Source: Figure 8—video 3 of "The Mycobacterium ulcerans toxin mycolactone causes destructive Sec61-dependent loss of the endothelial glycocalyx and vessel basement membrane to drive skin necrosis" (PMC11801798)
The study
M. ulcerans causes Buruli ulcer and makes mycolactone, a diffusible toxin that blocks the Sec61 translocon, through which most secreted and many membrane proteins enter the ER. The authors study what the toxin does to primary human endothelial cells.

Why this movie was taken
It belongs to a set of scratch assays testing whether laminin, a basement membrane protein, supplied on the plate affects toxin-exposed cells. Human umbilical vein endothelial cells (HUVECs) were seeded on a well coated with laminin-511 (chains α5, β1, γ1). Next day a line was scratched through the monolayer with a pipette tip and 10 ng/mL mycolactone was added. Companion movies show uncoated wells with solvent (DMSO) or mycolactone, and wells coated with laminin-411 or laminin-111 with mycolactone. Single panel, greyscale, no fluorescent marker; zenCELL Owl incubator microscope, one image every 15 min. Printed clock: 00min to 23h:15min. A ruler in µm is printed at lower left.

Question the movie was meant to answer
How do the cells on this coating behave around the scratch over about 23 h with the toxin: their movement, shape and attachment?

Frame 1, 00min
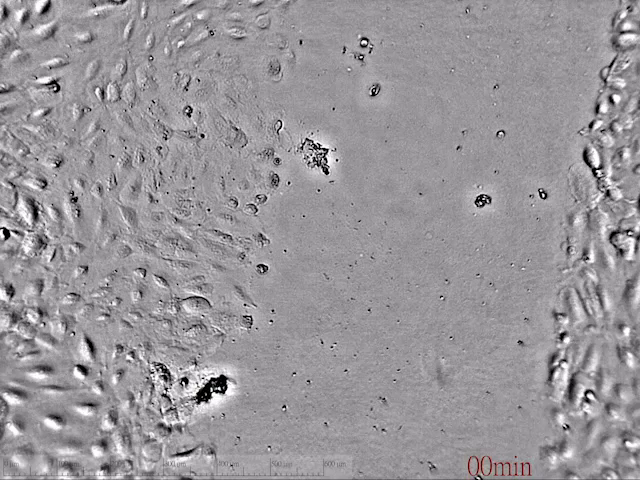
Human endothelial cells form a one-cell-thick lining, held to each other by VE-cadherin junctions and to their basement membrane by integrins, which grip laminins such as α5β1γ1 (511). When a scratch removes neighbours, cells at the free edge normally push out lamellipodia, take hold of the exposed substrate and draw the sheet behind them until the gap closes. That depends on a supply of new adhesion receptors and matrix proteins, most of which enter the ER through Sec61. Mycolactone blocks that entry, so existing surface proteins should run down over hours as they turn over. The experiment asks whether laminin-511 supplied from outside can offset the loss.

At time zero the toxin has had little time to act, and the cells look like a freshly wounded monolayer. Behind the left margin they are well spread and closely packed, many of them elongated, with contrast coming mainly from their thicker nuclear regions. The wound is roughly 550–600 µm wide and almost cell-free, apart from clumps and rounded bodies that are probably scraped-off cells. A few rounded cells along the left margin and the crowded, refractile right margin probably reflect mechanical injury rather than toxin. Neither front has clearly advanced; whether the scratch spared the laminin coat cannot be seen.

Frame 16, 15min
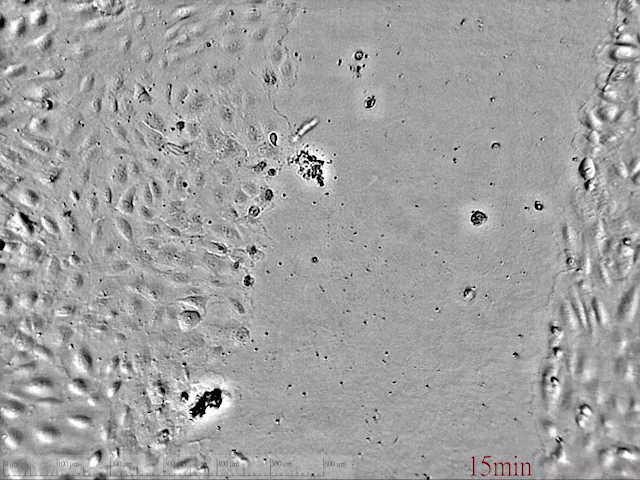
Within 15 minutes the endothelial cells are mainly recovering from the scrape. The free edges of the sheet look smoother and flatter, with a thin continuous border now visible along upper parts of the left margin and along the lower right one. These are probably thin lamellae resealing and spreading onto the exposed surface, although a focus change may also make them easier to see. Cells and loose clumps have shifted together, so that displacement is stage drift, and the gap has not measurably narrowed.

Several refractile bodies have left the right margin, probably damaged cells detaching or flattening, and a rounded body has newly settled in the gap. One domed cell just behind the left front has become more compact. It could be retracting or rounding for division; one frame cannot tell.

Most cells remain spread and in contact. That is expected this early, because blocking Sec61 stops new supply but leaves existing integrins and VE-cadherin at the surface, so it says nothing yet about protection by laminin-511.

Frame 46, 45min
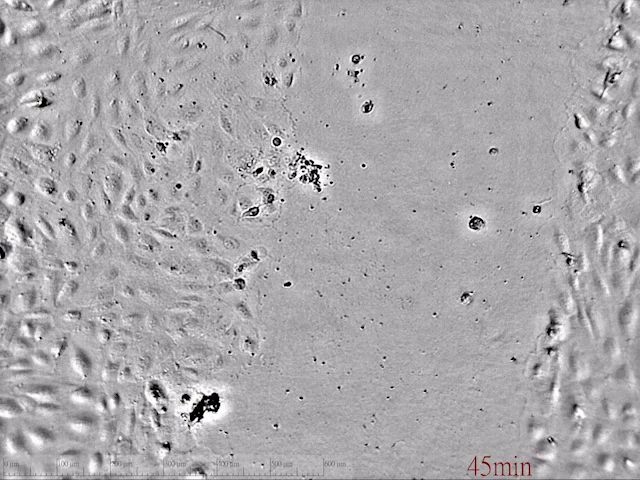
The endothelial cells at the wound edge are now spreading into the gap. Along the upper right margin, a thin border has moved roughly 30–40 µm beyond the thicker cell bodies, more than the small stage drift, and the lower right margin has also extended. This supports the earlier reading of lamellae over a focus effect. The left front has advanced less, although a rounded cell there has become elongated within a thin skirt. Actin-driven protrusion is probably gripping the exposed surface through integrins already in the membrane, so it need not wait for new Sec61-dependent proteins. Laminin-511 may assist, but this movie alone cannot separate it from other matrix.

A plump refractile cell at the right margin is no longer distinct, probably flattened or detached. The domed cell behind the left front rounded further, then disappeared from its place without clear daughters, so flattening or detachment is likelier than division. Most of the sheet remains spread, with no recognisable toxin effect yet.

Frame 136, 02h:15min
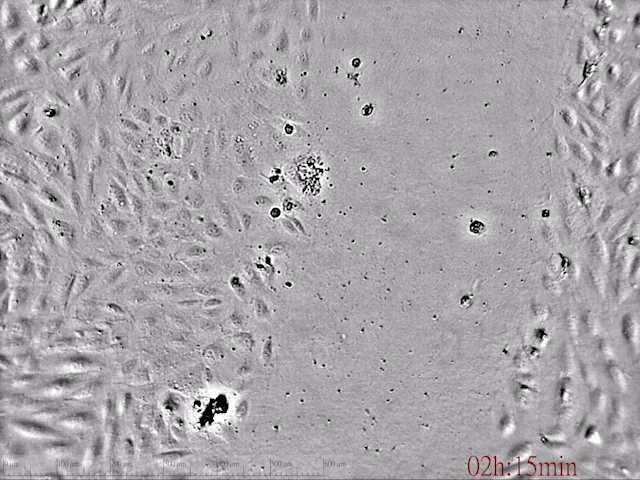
The endothelial cells have moved from spreading to collective migration: their bodies are now following the thin lamellae seen earlier. Nuclei along the right margin have advanced roughly 30–50 µm, occupying ground that held only a thin border at 45 min, and the left front now also moves forward, while loose debris in the gap has shifted by only a few micrometres. The gap has narrowed modestly and steadily. Leading cells probably pull through integrin-based adhesions and actomyosin contraction, with intact junctions drawing followers along. The large clump on the left sheet has also been carried forward, which suggests traction from the cells beneath it.

Several refractile cells have lost their bright outlines, and the right margin looks more spread, consistent with recovery from scraping, though some may have detached. There is no widespread rounding or retraction. At just over two hours, existing surface proteins probably still suffice, so this migration does not yet show that laminin-511 is compensating for Sec61 blockade.

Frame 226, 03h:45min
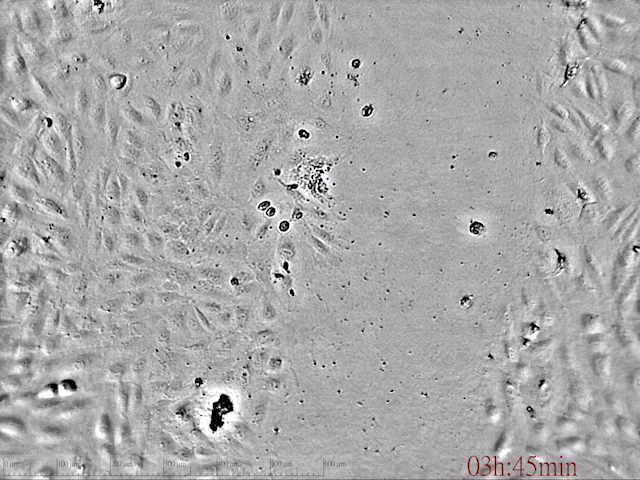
The endothelial sheet is now dividing as well as migrating. Several cells behind the left front balled up and resolved into close pairs, including one beside the granular clump and one deep in the lower sheet. Another pair formed farther back within about 15 minutes, and one rounded cell in the upper sheet has not yet split. This brief, scattered rounding fits mitosis, when cells loosen their adhesions to divide, better than toxin-driven detachment. These cells were probably committed to division before much Sec61-dependent protein was lost, so it does not show resistance to mycolactone.

Both fronts keep advancing, with leading cell bodies moving roughly 25–50 µm in 90 minutes while settled debris in the gap stays put. Some leaders are stretched toward the gap, but most followers remain spread and close behind. The granular clump is loosening and riding forward with the left sheet. Adhesion and traction are therefore still working; laminin-511's contribution remains untested at this early stage.

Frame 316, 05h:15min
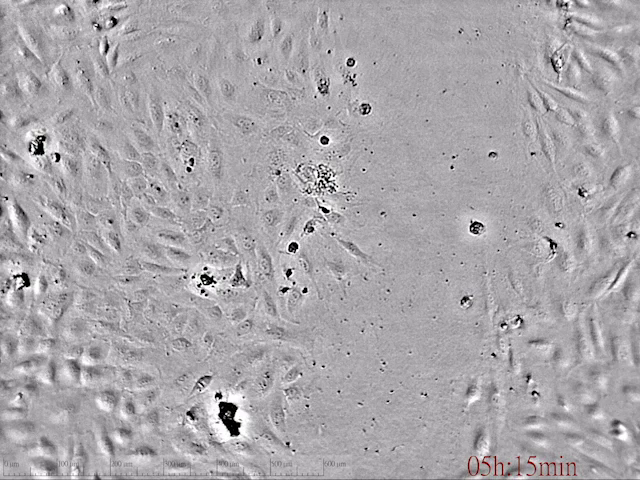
The endothelial cells are still closing the wound, dividing and respreading as they go. The daughter pairs seen earlier beside the granular clump and deep in the lower sheet lost their bright outlines within about 30 minutes. Another lower-sheet cell rounded, split and flattened in similar time. Daughters regaining hold this quickly means integrin adhesion still works. By contrast, a compact dark body near the left front never respread and is carried along, so it is probably a dying cell or debris.

The gap is now roughly 300–350 µm across in most places. The foremost left leader moved about 60 µm and became spindle-shaped, and upper right leaders also lengthened. This fits polarised migration, though early toxin-related elongation cannot be excluded.

Granular bodies appeared abruptly at scattered sites in the left sheet, one then shedding fragments. They suggest isolated apoptosis, although settling debris is possible. Surrounding cells remain spread, so this is not general detachment, and laminin-511's contribution remains unresolved.

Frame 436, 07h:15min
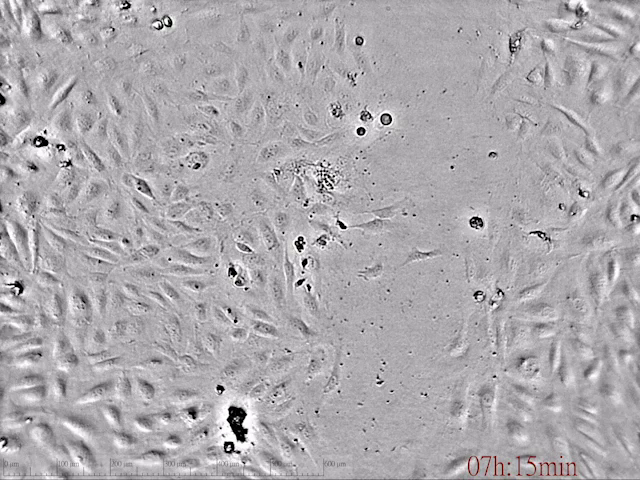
The endothelial cells at the left front are now migrating partly as individuals, ahead of the sheet. One foremost leader has travelled about 130 µm in two hours, and now lies alone in the gap as a thin, branched spindle with bare substrate behind it, while the sheet followed by only about 40–65 µm. Its grip on the substrate must still support traction, but its contacts with followers have been lost. Leaders can also break away without toxin, so early VE-cadherin loss is only a possibility. The right front advances too, leaving a gap of roughly 200–260 µm above and below these leaders.

Another elongated upper left leader rounded up within the last half hour; division or loss of adhesion could explain this. New paired cells in the upper sheet indicate that division continues. The compact bodies at the left front are still carried along without respreading, favouring dead cells or debris. Most of the sheet remains spread at seven hours, so widespread detachment has not begun.

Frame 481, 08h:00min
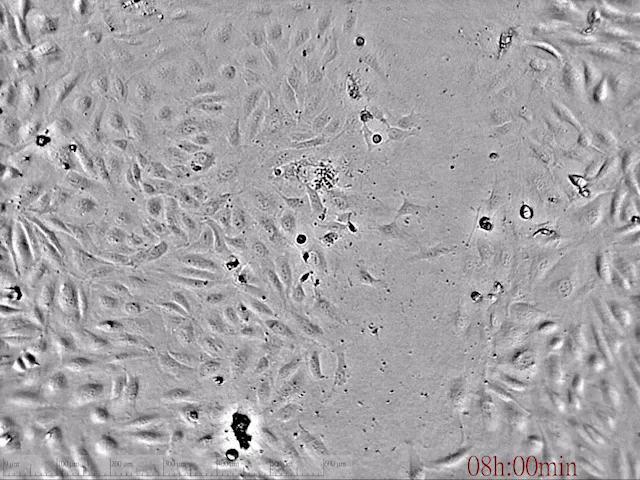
The endothelial cells are still dividing and regaining their grip at eight hours, even at the exposed front. The upper left leader that had rounded up split into a close pair within 15 minutes and, another 15 minutes later, was two flattened, branched cells reaching into the gap. This settles the earlier ambiguity in favour of division. Respreading shows that daughters can still form adhesions, probably using integrins already made. Deep in the lower left sheet another cell rounded and is now dividing.

The lone leader has slowed, moving only about 20–30 µm, but its tip now approaches the thin right front. Cells behind it advanced about 35 µm and took on branched shapes, so this front is migrating loosely; normal leader behaviour and early junction weakening both remain possible.

A refractile rounded body is newly visible at the right front, either a rounding cell or a detached one. Most of the sheet stays spread, so widespread detachment is still absent; laminin-511's part remains unproven.

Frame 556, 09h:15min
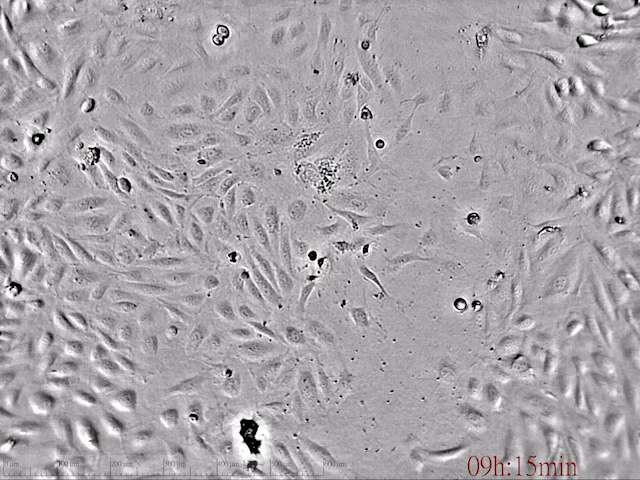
The endothelial cells are joining up across the upper wound while the lower gap stays open. The branched cell trailing the first lone leader moved about 90 µm, then drew in its extensions and became compact beside the upper right front. Spindle-shaped cells, probably the recent daughters, now bridge much of the upper space; below, roughly 150–180 µm remains. Traction still works, but contacts at the front are sparse.

Division continues in both sheets. The lower-sheet cell finished and flattened, two rounded cells in the upper right sheet became pairs, and an upper left cell split within 15 minutes of rounding. The refractile body at the right front briefly looked double and then flattened, so it was probably mitotic; its granular neighbour never respread and is probably dying.

Two left-sheet cells turned granular, suggesting scattered apoptosis. Lower left cells look plumper, either early retraction or focus. Most remain attached at nine hours, which fits laminin-511 support but does not prove it.

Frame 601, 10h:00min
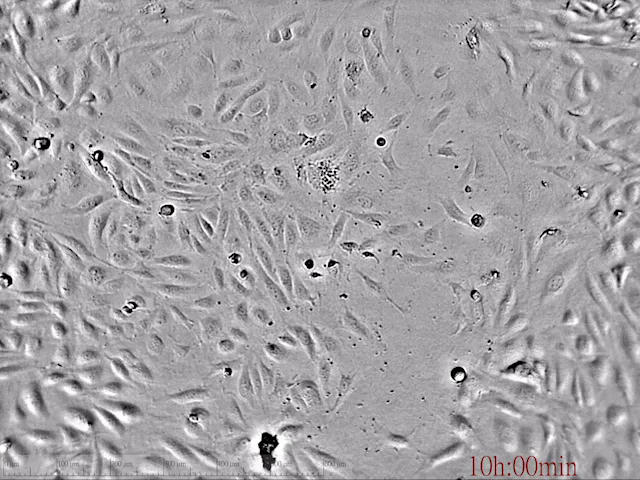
The endothelial cells are still dividing across the sheet ten hours into toxin exposure, and most regain their grip fast. In the left sheet three cells rounded by 9h45 or just before. One was already a close pair at 9h45 and had flattened into elongated daughters 15 minutes later; two others have only now become pairs. Beside the right front, a rounded cell in the gap doubled at 9h30, then spread into branched cells, while a compact dark companion did not. Such quick respreading shows adhesion is working, probably through integrins already at the surface, with laminin-511 a possible ligand.

Two other cells, one in the left sheet and one at the lower right front, are rounded and undivided, so mitosis is likely but unproven.

Cells fill the upper wound only loosely. Below, one spindle has separated from its neighbour and moved into a gap still about 150 µm or wider. The plump lower left cells have not progressed to detachment, so a toxin effect there remains doubtful.

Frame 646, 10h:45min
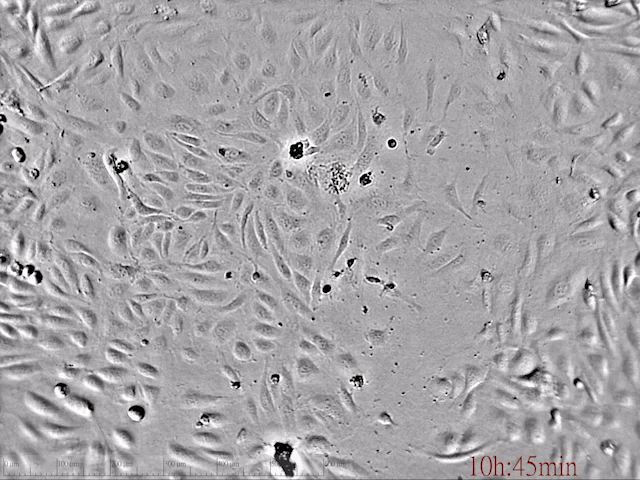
The endothelial cells are mostly dividing and respreading, and both rounded cells left undecided at ten hours now prove to have been mitotic. The left-sheet cell was a pair by 10h15 and had lost its rounded outline 15 minutes later. The one at the lower right front split around 10h30 and now lies as flattened cells at the edge of the gap. Nearby, another rounded by 10h15, was a clear pair at 10h30 and has since flattened. At the far left margin a large rounded cell has given way to a row of small round bodies, probably new daughters; two more cells in the lower left have just rounded. Adhesion therefore still supports rapid re-attachment, with laminin-511 a possible ligand.

A compact dark mass appeared abruptly by 10h30 beside the granular clump and persists; settled debris or a dying cell would fit. Its neighbours stay spread. The upper wound remains loosely filled, and the lower gap has closed little, still roughly 130–190 µm.

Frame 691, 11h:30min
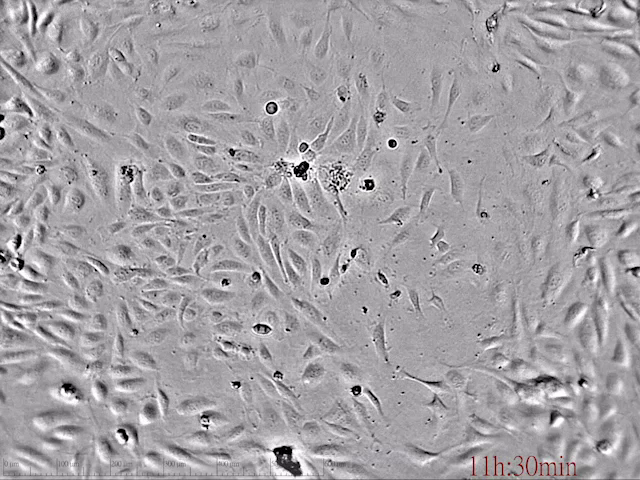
The endothelial cells are still dividing and quickly regaining their grip, now even among isolated cells in the wound. A rounded cell in the gap split by 11h15 and is now two small branched cells. One in the lower-left sheet, rounded at 11h00 with a dark midline band suggesting aligned chromosomes, was a pair 15 minutes later and is already flattening. An upper-left cell followed the same course. Respreading without close neighbours suggests integrin grip on matrix suffices, with laminin-511 a possible ligand.

Of the two lower-left cells rounded at 10h45, one appears to have divided and spread. The other is still compact and darkly textured, so delayed mitosis or death is possible. Most of the far-left row has flattened, fitting daughters, but a dark body remains.

A long spindle from the lower right front now nearly meets left-sheet cells, narrowing the gap locally; open substrate remains above it. Migration thus continues at 11.5 hours as loose, sparsely connected cells, with no widespread detachment.

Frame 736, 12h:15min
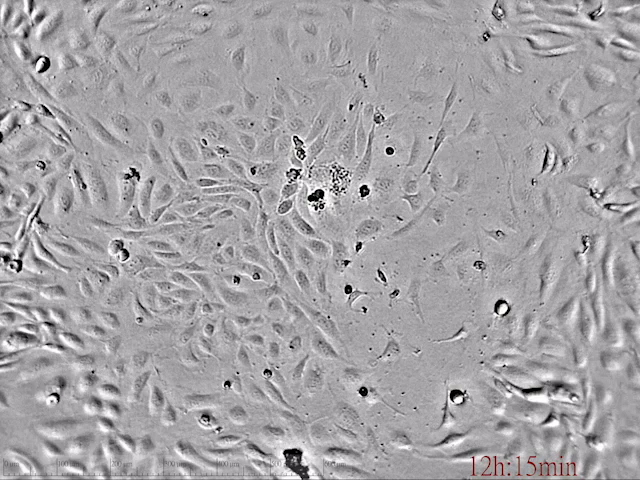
The endothelial cells continue to divide with well-timed mitoses at twelve hours. A left-sheet cell rounded by 11h45, showed a dark central band suggesting aligned chromosomes at 12h00, and is now a close pair. An upper-left cell already rounded at 11h30 became a pair by 11h45, and its daughters have since flattened. Three others have just rounded, one at the upper left and two near the lower right front; mitosis is likely, but detachment remains possible.

The lower gap is not sealing. The spindle that nearly bridged it no longer does, and short, branched cells sit alone there. They still grip and crawl, probably through existing integrins, with laminin-511 a possible ligand, but keep few contacts. Weakening junctions or normal scattering could explain this.

Beside the granular clump, small refractile bodies lengthened by 12h00 and now look lumpy, suggesting a dying cell or loosened debris. Neighbouring cells remain spread, so cell loss is still local.

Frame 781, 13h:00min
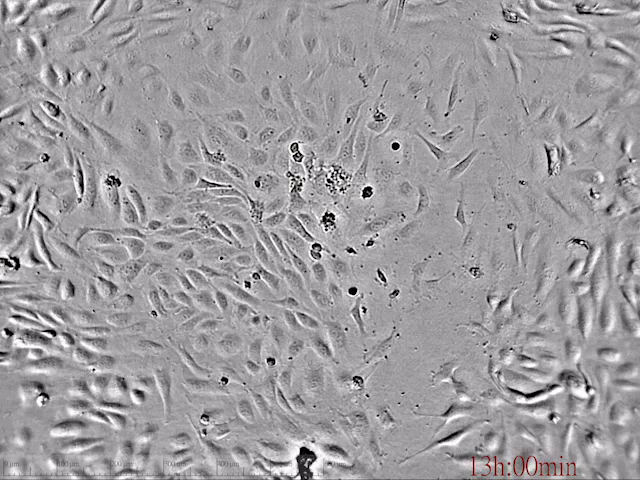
The endothelial cells are still completing mitosis and regaining their grip at thirteen hours, including at the wound edge. One of the two rounded cells at the lower right front became a clear pair by 12h45 and is now flat and branched; the other flattened over the same period, leaving branched cells in its place, so it probably divided too. The left-sheet pair had flattened by 12h30. Below the granular clump, a newly rounded cell showed a dark midline band at 12h45, suggesting aligned chromosomes, and is now a pair. Existing integrins probably still hold the matrix, with laminin-511 one possible ligand.

Migration remains loose. In the upper wound, a long spindle has given way to shorter, separate cells. Below, a long spindle reaches toward the left sheet, but open substrate remains, so contacts between cells stay sparse.

Granular patches appeared in the left sheet by 12h45 and persist, suggesting scattered apoptosis or carried debris. Neighbours remain spread, without general detachment.

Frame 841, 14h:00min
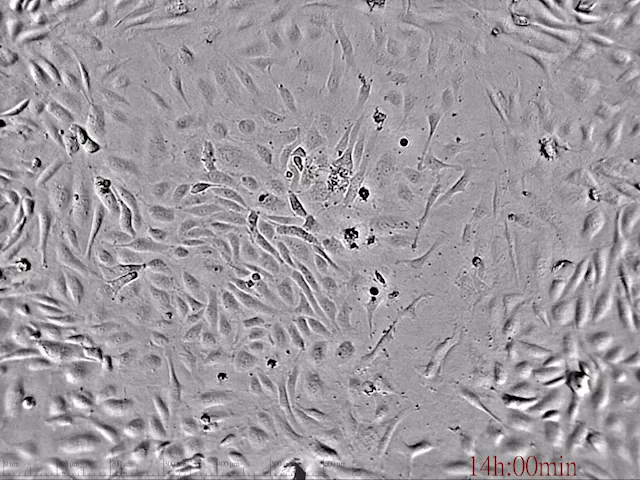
The endothelial cells are still creeping into the lower wound at fourteen hours, increasingly as separate, stretched cells. Two compact dark bodies at the left front were carried roughly 40 µm gapward while other debris barely moved, so cells beneath still exert traction. The long lower-right spindle has withdrawn, and its branched neighbour has elongated within the gap. Adhesion holds, but cohesion is poor; junction loss or ordinary scattering could explain this.

The pair below the granular clump flattened within 15 minutes, so daughters still regain hold. Other cells are switching texture instead. An upper-left cell that was granular at 12h45 smoothed, became compact by 13h30, and was a lumpy group of lobes by 13h45 without clear daughters. Bodies behind the upper right front were granular at 13h15, smooth at 13h30 and granular again now, while several left-sheet patches became narrow, sharply outlined cells. Reversal this quick fits retraction with transient blebbing better than completed apoptosis, though overlapping cells could look similar. Most neighbours remain spread, compatible with laminin-511 support but not proof of it.

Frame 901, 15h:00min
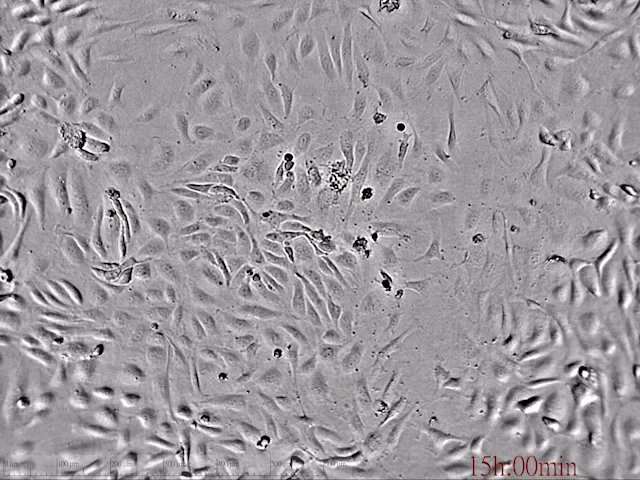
The endothelial cells are changing shape while only slowly narrowing the lower gap at fifteen hours, and contacts may be loosening inside the sheet as well as at its edge. In the lower-left sheet, spindle cells drew out into very long, thin strands by 14h45, and cells in the right sheet now form narrow, branched links. Persistent attachments with retracting cell bodies could produce this, an effect expected if toxin depletes junction proteins, though ordinary migration can do so too. Spindles reach in from the left front and a compact branched cell lies alone inside, leaving the widest clear passage at roughly 110–150 µm, against about 160–190 µm between 13h and 14h. Closure is therefore slow but has not stopped. In the upper wound, long spindles have given way to shorter, broader cells.

Not all rounded cells recover: two bodies beside the granular clump looked paired at 14h30 but are now dark and compact, suggesting death or debris. The upper-right bodies were smooth and refractile again by 14h15 and remain so, another reversal of the granular state. Most cells remain attached, compatible with laminin-511 support.

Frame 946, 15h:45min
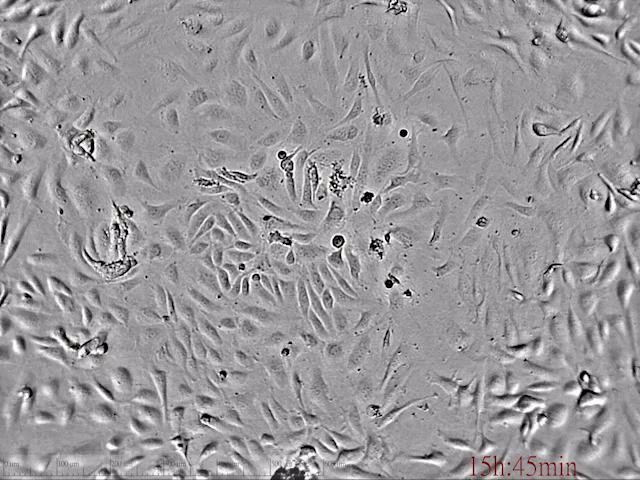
The endothelial cells are still remodelling at nearly sixteen hours, and the clearest change is local retraction and roughening inside the left sheet. In the curved cluster near the far-left margin, smooth, narrow cells had become coarsely granular by 15h45; a pair nearer the granular clump also roughened. Similar roughening elsewhere in this well reversed within 15–30 minutes, so transient blebbing of retracting cells is at least as likely as apoptosis. In dermal microvascular endothelial cells given a similar dose, late apoptosis mainly came after day three (PMC4504485). Most neighbours stay spread.

The very long strands in the lower-left sheet had shortened into an ordinary wedge-shaped cell by 15h15–15h30, so they were transient stretching, weakening my suggestion of junction loss. Below the granular clump, a cell that rounded by 15h15 is now a smooth ball without clear daughters; mitosis or death could explain it. The upper-right bodies turned granular at 15h30 and now form a smoother teardrop cell with thin processes, so their state is still switching.

A left-front spindle nearly reaches branched right-front cells, though bare substrate remains above. Adhesion and traction therefore persist, without establishing protection by laminin-511.

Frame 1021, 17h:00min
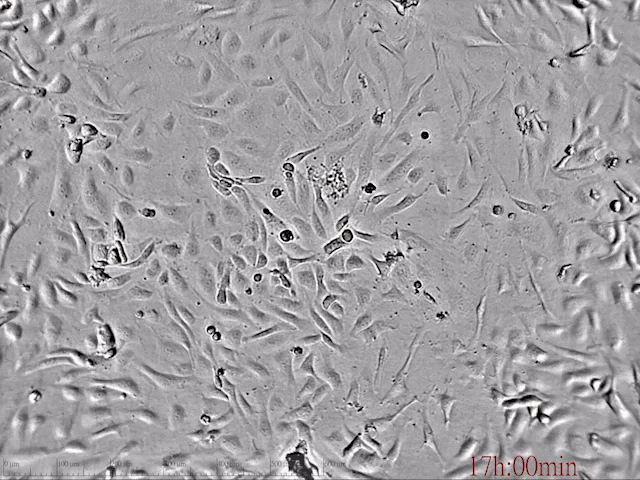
The endothelial cells keep dividing at seventeen hours, while a few rounded cells stay rounded. An upper left-sheet cell rounded by 16h00, was a pair at 16h15 and had flattened by 16h30. A lower-left cell rounded by 16h30 and is now a close pair, so existing adhesions probably still let daughters regain hold. By contrast, the ball below the granular clump has stayed compact for at least 1 h 45 min beside another cell, and a nearby granular body condensed into another persistent ball. Death or stalled mitosis is likelier for these two.

The granular cells near the far-left margin and nearer the clump became largely smooth, narrow and sharply outlined again, so their roughening was reversible. The upper-right teardrop cell has become lumpy.

In the lower wound, a left-front spindle and a branched cell met near 16h00 but separated by 16h15. Single spindles now lie across much of this space, breaking the open substrate into smaller patches, the largest below about 10,000 µm² against some 16,000 µm² at 15h. The gap is being occupied by cells without stable contacts, consistent with weak junctions or ordinary scattering. Most cells remain attached; laminin-511's contribution is still unproven.

